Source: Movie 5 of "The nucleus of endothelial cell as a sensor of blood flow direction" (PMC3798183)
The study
The authors culture human umbilical vein endothelial cells (HUVECs) on fibronectin-coated glass in microfluidic chambers, expose them to controlled fluid forces, and measure each cell's polarity as the direction from the centre of the nucleus to the microtubule organizing center (MTOC).

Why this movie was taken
It tests a brief mechanical force instead of sustained flow. An air bubble is passed through a chamber holding a monolayer described as confluent and non-polarized; otherwise perfusion is very slow (shear stress 0.14 dyn/cm2). No drug is used. Grey is GFP-α-tubulin (microtubules). Bubble and flow move left to right. Coloured arrowheads mark the polarity of individual cells. The inset has a colour bar (red at its left end, through yellow and green, to blue at its right end) and a black arrow for the average polarity in that frame, relative to the direction of bubble passage. The printed clock runs from 0 to 145 min, about 5 min per frame (inferred from 30 frames). The time of bubble passage and the scale bar length are not known from the available text.

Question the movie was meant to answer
Does the relative position of nucleus and MTOC differ before and after the bubble passes, and if so, how, how fast and for how long?

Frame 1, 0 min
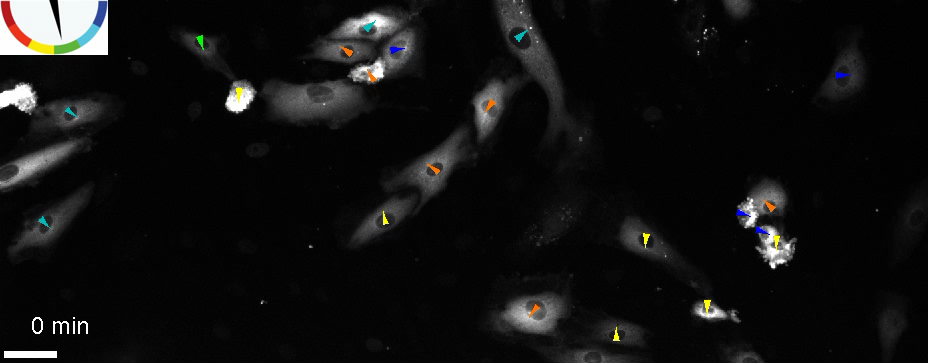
These human endothelial cells each carry an internal axis, running from the centre of the nucleus to the MTOC, the hub that organizes most of their microtubules. The MTOC is usually held close to the nucleus by motors and cytoskeletal links, while actin and microtubules position the nucleus itself. The axis can therefore turn because either one moves. In other work, sustained high shear turns it upstream (PMC7960671, using the Golgi). Here a passing bubble's air-liquid interface should instead deliver a brief, strong force, testing whether a mechanical jolt is enough and whether its effect lasts.

At 0 min the cells show no common polarity along the bubble's path. Of 21 marked axes, about a dozen lean upstream and nine downstream, neighbours often disagree, and the average points almost across the path. GFP-α-tubulin fills the cytoplasm and leaves nuclei as dark ovals; in the close-up, two cells have axes pointing obliquely downstream, with individual microtubules unresolved. Most labelled cells are spread or elongated without one shared orientation, while a few very bright, ragged, rounded ones are probably thick and weakly spread, which hides their MTOCs. The dark spaces, with faint nuclear outlines, probably hold weakly expressing or unlabelled neighbours, so confluence cannot be confirmed here. Nothing in this frame shows the bubble, making this the apparent baseline.

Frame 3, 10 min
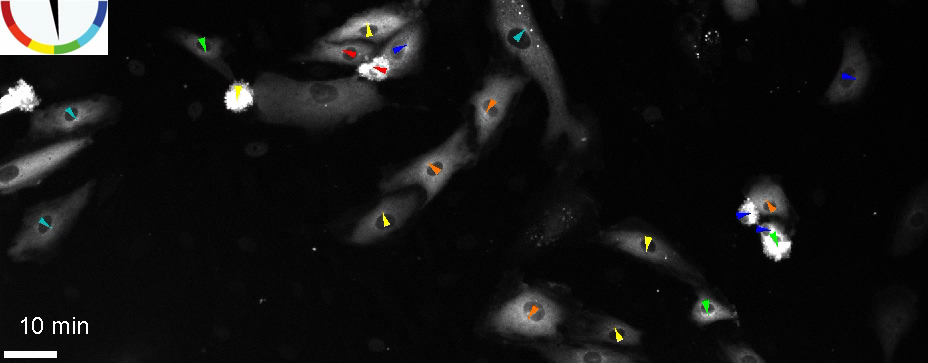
The cells are remodelling their shapes individually, but they have not acquired a shared polarity, so the near-crosswise average has barely moved. Most nucleus-MTOC axes drift only slightly. The clearest exception is the uppermost cell of the crowded cluster, whose axis swings from obliquely downstream to slightly upstream within the first 5 min and then holds. Its neighbour turns more directly upstream, while the adjoining cell stays downstream. Such uncoordinated turns probably reflect local nuclear or MTOC repositioning rather than a common directional cue, though a weak early response cannot be excluded because the time of bubble passage is unknown.

The broad, unmarked cell below the crowded cluster extends its edges as its GFP-α-tubulin dims; its total signal falls by only a few per cent, so it is mainly thinning as it spreads. A spindle-shaped cell farther downstream grows a tapering extension upstream with little change in its axis, so edge protrusion need not immediately turn it. The small bright cell beside it flattens and spreads, so it is attached and active.

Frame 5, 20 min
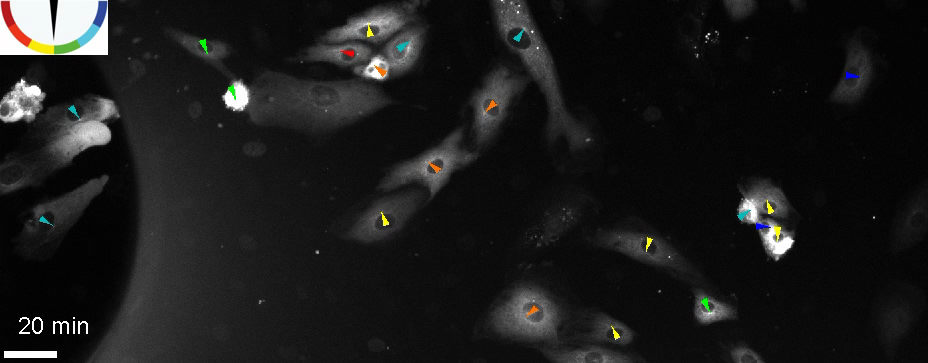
The bubble has reached the cells, and its first visible effect is to push their contents downstream rather than turn their axes. Its curved leading edge has passed three elongated upstream cells since 15 min. GFP-α-tubulin has piled up at the downstream ends of two of them, one now a smooth, blunt bulge, and the third's tip has advanced and rounded. The upstream parts have dimmed, leaving fibrous microtubules visible around the nuclei. The moving interface probably sheared and squeezed the cells, driving fluid cytoplasm forward while the anchored network and nucleus resisted; the bright ends more likely reflect thickness than new microtubules. Behind the edge, inside the bubble, cells look thinner and sharply outlined, and the rounded group at the upstream margin now shows its nuclei: the bubble seems to press cells flat.

Nuclei shift only slightly, and the two marked axes among these cells still point obliquely downstream, as before. Cells ahead of the bubble mostly hold their polarity; only some rounded, bright cells turn appreciably. The average therefore stays nearly crosswise. The earlier turns precede the interface, but background haze has risen since 10 min as the bubble approached, so the displaced fluid may already have acted weakly.

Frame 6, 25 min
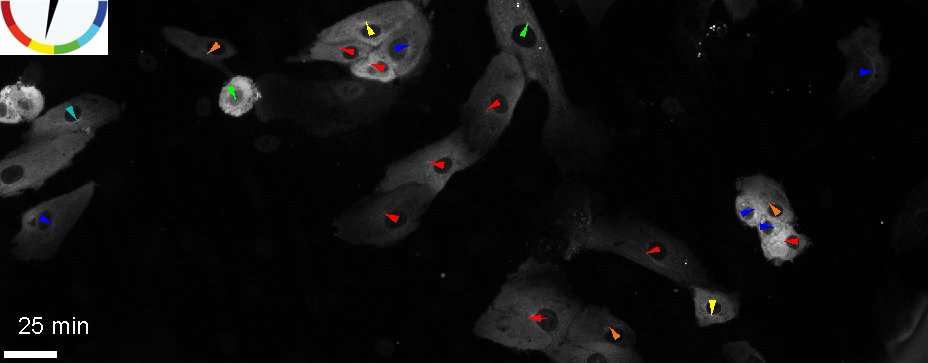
The bubble now covers the cells, and many have turned their axes upstream within 5 min. Its leading edge is only just leaving at the downstream corner, still convex downstream, so its rear has not yet come by. The clearest turns are in the central three-cell chain, the spindle-shaped cell and the broad cell below it: axes within 45° of straight upstream rise from five to nine of 21. In the chain and broad cell, nuclei have moved downstream by roughly a third to half a nuclear width, while the MTOCs have moved much less. This suggests that the force pushed the bulky nucleus past a better-anchored MTOC, though active transport cannot be excluded.

The two marked upstream cells and several others still point downstream, so the average tilts only modestly upstream.

The cells are flattened as well as pushed. Footprints widen by about a fifth in the chain, rounded cells open out, and the middle chain cell's nucleus spreads to about 1.4 times its area, so refocusing alone cannot explain it. Capillary pressure on a thin liquid film is the likely cause, and thinness could also explain the smoother GFP-α-tubulin. The blunt bulge has spread back out.

The broad, unmarked cell below the crowded cluster abruptly loses more than half its GFP-α-tubulin signal while its outline and nucleus remain. It has probably leaked cytoplasm through a torn membrane; advancing air fingers damage epithelial layers in other work (PMC9221382).

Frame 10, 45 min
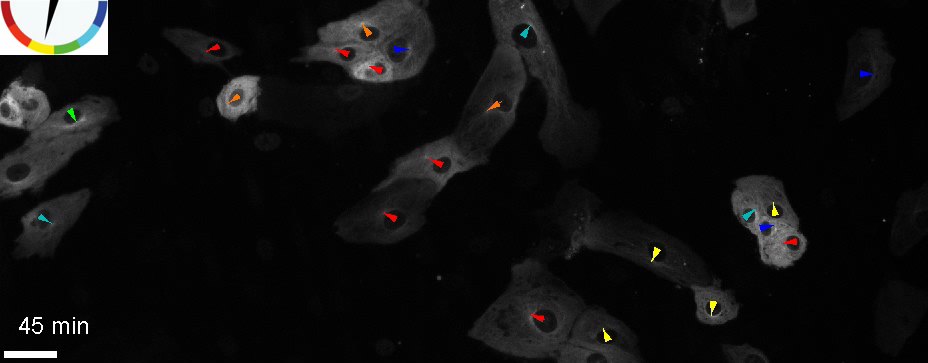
The cells keep the upstream bias and the flattened form they took when the bubble's front swept over them 20 min ago. No rear edge has come into view and the outlines stay thin and sharp, so they are probably still under the bubble; this interval therefore cannot show whether polarity survives release of the force. The average axis stays modestly upstream. Throughout the central chain and in the broad cell below, nuclei remain downstream of their MTOCs, held by re-anchoring, slow relaxation or continuing pressure.

Individual axes still diverge. The spindle-shaped cell turns from upstream to nearly crosswise by 30 min and holds, its MTOC apparently shifting more than its nucleus. The rounded upstream cell turns upstream in the same step, while the two marked upstream cells still point obliquely downstream. Such opposing turns, and the flicker in the downstream cluster, offset each other.

The downstream cluster keeps spreading, its footprint growing by about a quarter since 25 min. GFP-α-tubulin regains brighter perinuclear foci and streaks in several cells, probably as microtubules regrow or regroup around the MTOC, though refocusing could contribute. The slender upstream cell retracts its tip slightly.

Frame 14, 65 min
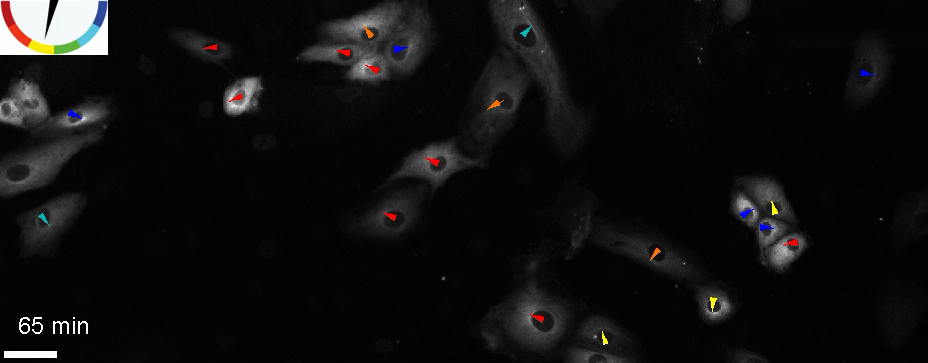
The cells stay flat and mostly hold their axes until 60 min; then, within 5 min, they thicken and draw in together across the field. This is probably release rather than a spontaneous contraction: liquid has most likely returned behind the bubble, so the pressure flattening the cells is gone. Footprints shrink by about a sixth to a quarter, the chain's returning to its size at 20 min; the middle chain cell's nucleus begins to narrow, and the soft glow around cell bodies seen before the bubble is back. The rear edge itself passed unseen, so this timing is inferred. The abruptness and field-wide extent fit a passing interface better than independent actomyosin responses, although elastic recoil and tension may shape it.

The middle chain cell pulls into a body with concave edges and tapering corners, the rounded upstream cell narrows, and dark seams open in the downstream cluster. In the upstream group, the upper marked cell withdraws from its lower neighbour and GFP-α-tubulin brightens beside its nucleus as it thickens.

Polarity survives this release: the average stays as far upstream as before, and the chain and the broad cell below keep nuclei downstream of their MTOCs. The upper marked upstream cell turns further downstream in two steps, while the spindle-shaped cell tilts slightly upstream by 50 min.

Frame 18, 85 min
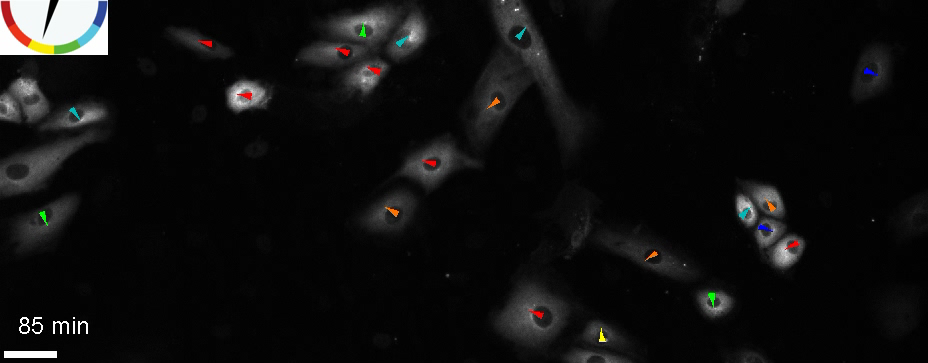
The upstream bias grows slightly, about an hour after the bubble's front arrived and some 20 min after the cells were apparently freed from it. No more cells point upstream (about 13 of 21 now, against 14 before). Instead, several downstream axes swing toward crosswise: the two marked upstream cells, the right-hand member of the crowded cluster and the left-hand cell of the downstream cluster. These turns are gradual or stepwise, too slow for a direct push, so they probably reflect active repositioning of nucleus or MTOC by motors and actomyosin. Counter-turns persist, notably the uppermost crowded-cluster cell, which drifts from upstream to nearly crosswise.

The cells go on drawing in, now more slowly and beyond simple recovery: the chain's footprint falls below its size just before the bubble. The broad cell withdraws its ragged edges, the lowest chain cell compacts, and seams widen within both clusters. This slow part is more likely active contraction or weakening adhesion. It is not uniform: the lower crowded-cluster cell pushes out a bright lobe by 75 min, then reshapes it while its axis stays upstream, again separating edge activity from polarity.

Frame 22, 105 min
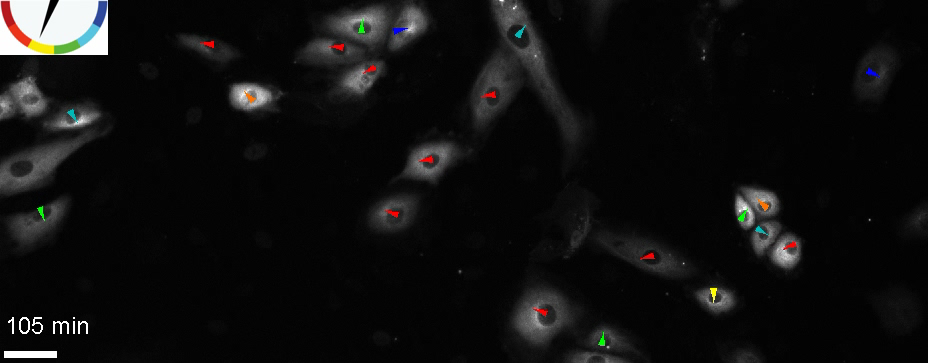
The cells deepen the upstream bias without recruiting new members: about 12 of 21 still point upstream, much as at 85 min, but several of those axes now lie more directly along the path. The upper chain cell realigns from 90 min, the lowest chain cell and the spindle-shaped cell around 100 min. In the upper chain cell, the MTOC end of the axis moves along the cell about twice as far as the nucleus, so this late adjustment is probably active MTOC repositioning by motors rather than more nuclear displacement. In the other two the shifts are too small to say which part moves. Slow perfusion is a weaker explanation, because low shear did not turn endothelial cells upstream in other work (PMC7960671).

Other cells counter this. The rounded upstream cell tilts toward crosswise by 95 min, while the right-hand crowded-cluster cell turns back downstream, reversing its earlier swing. The average therefore gains little.

Compaction continues: the middle chain cell withdraws its downstream process, the upper chain cell and broad cell narrow, and the rounded cell has ragged processes on its downstream side, probably retraction fibres left by still-adherent edges. Sustained actomyosin tension remains the likeliest driver.

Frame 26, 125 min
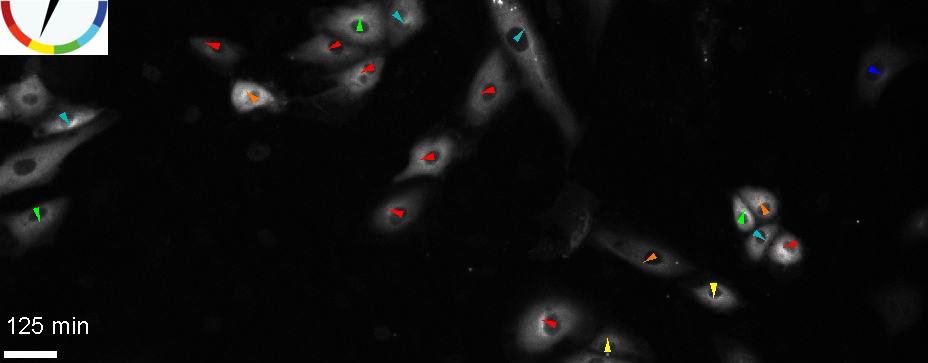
The cells keep their upstream bias about an hour after they were apparently freed from the bubble, while compaction becomes uneven and some cells extend locally. The average axis barely moves and about 12 or 13 of 21 cells point upstream, the possible extra one being nearly crosswise. Throughout the central chain and in the broad cell below, MTOCs stay upstream of the nuclei, so this arrangement is probably being actively maintained, although slow perfusion cannot be excluded.

The middle chain cell grows a tapering process toward its lower neighbour without turning its axis, and the middle crowded-cluster cell also extends upstream. Local actin protrusion, with microtubules filling in, could explain this, and the chain's total footprint stops shrinking. The broad cell instead keeps contracting, losing about another fifth of its footprint as it shifts downstream, and GFP-α-tubulin brightens on its nucleus's upstream side, consistent with microtubules gathered around the MTOC.

Individual axes remain adjustable: the right-hand crowded-cluster cell swings back toward crosswise by 115 min and holds, while the spindle-shaped cell loses some upstream alignment by 125 min.

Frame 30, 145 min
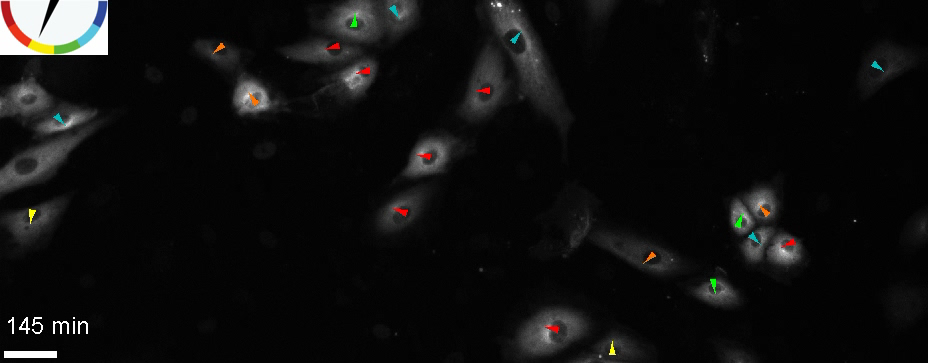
The cells end the movie still biased upstream, two hours after the bubble's front arrived and about 80 min after liquid apparently returned. The average axis is essentially unchanged and about 12 of 21 cells point upstream. The central chain and the broad cell below keep MTOCs upstream of nuclei, most likely through active anchoring. Since a dozen cells already leaned upstream at baseline, the lasting change is tighter alignment, not wholesale recruitment: axes within 45° of straight upstream have gone from three to nine, while those within 45° of downstream have fallen from seven to one or two. Slow perfusion cannot be excluded as a support.

Elsewhere, axes flicker around crosswise or in the downstream cluster and cancel out, and that cluster spreads slightly again.

The middle chain cell withdraws most of its tapering process by 135–145 min without turning, so that extension was transient. The lower crowded-cluster cell condenses GFP-α-tubulin into irregular bright clumps beside its nucleus from 135 min, while the thin upstream sheet narrows toward fibrous strands reaching toward the rounded upstream cell. It is probably retracting and bundling or clustering microtubules, though stress or cell thickening could contribute.

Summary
Each endothelial cell carries an axis from nucleus to MTOC, set by the forces that hold and move both. From 0 to 15 min these axes share no clear direction. The bubble's front arrives by 20 min, pushing cytoplasm into the downstream ends of the first cells it crosses, and by 25 min the bubble covers almost the whole field. By then, the central chain and several other cells have turned their axes upstream, as nuclei moved downstream while MTOCs shifted much less. That suggests passive displacement of the bulky nucleus past a better-anchored MTOC. The cells are also flattened, with wider footprints and, where measurable, broader nuclei, and stay so to 60 min, probably because the bubble still covers them. Near 65 min they thicken and draw in together, most likely as liquid returns, then compact slowly beyond their earlier size. Polarity survives this release. From 90 min, some cells tighten their alignment, in the upper chain cell mainly by movement of the MTOC. The upstream bias lasts to 145 min, although individual axes keep changing, so it is probably maintained by active anchoring.

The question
Yes, modestly. Nucleus-MTOC position differs after the bubble: in responsive cells, the MTOC comes to lie more directly upstream of the nucleus. The turn appears between 20 and 25 min, as the front crosses, deepens by 105 min and persists at 145 min, two hours after the front and about 80 min after the apparent return of liquid. The clearest evidence is the central chain and the broad cell below it at 20, 25, 65, 105 and 145 min. About 12 of 21 cells leaned upstream at both start and end, but axes within 45° of straight upstream rose from three to five before the front to nine, and those within 45° of downstream fell from five or more to one or two. The rear of the bubble is never seen, so how long the force lasted is inferred. With few cells, a short baseline, no bubble-free control and continued slow perfusion, causality and full duration remain uncertain.

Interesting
First, a broad, unmarked cell below the crowded cluster loses more than half its GFP-α-tubulin signal between 20 and 25 min, while other cells lose far less, yet its outline and nucleus stay faintly visible at 65 min. The interface may have ruptured its membrane, releasing soluble GFP-α-tubulin, without detaching it. The sudden loss is clear, the cause is not. A membrane-impermeant dye and a membrane marker would test this.

Second, cells flatten together at 20–25 min and thicken together at 60–65 min. Confinement under the bubble and its release would explain both; a delayed contraction triggered by damage or imaging is less likely for the abrupt step but possible for the slow compaction that follows. Recording the rear edge, a RhoA sensor and ROCK inhibition would separate these.

Third, the long cell crossing the upper field and the most downstream marked cell keep downstream axes throughout, while neighbouring chain cells realign. Tighter nuclear anchoring or different local force could protect them. The difference is clear, the explanation speculative. Disrupting LINC complexes or microtubules, while tracking nucleus and MTOC separately, would test whether anchoring determines response.

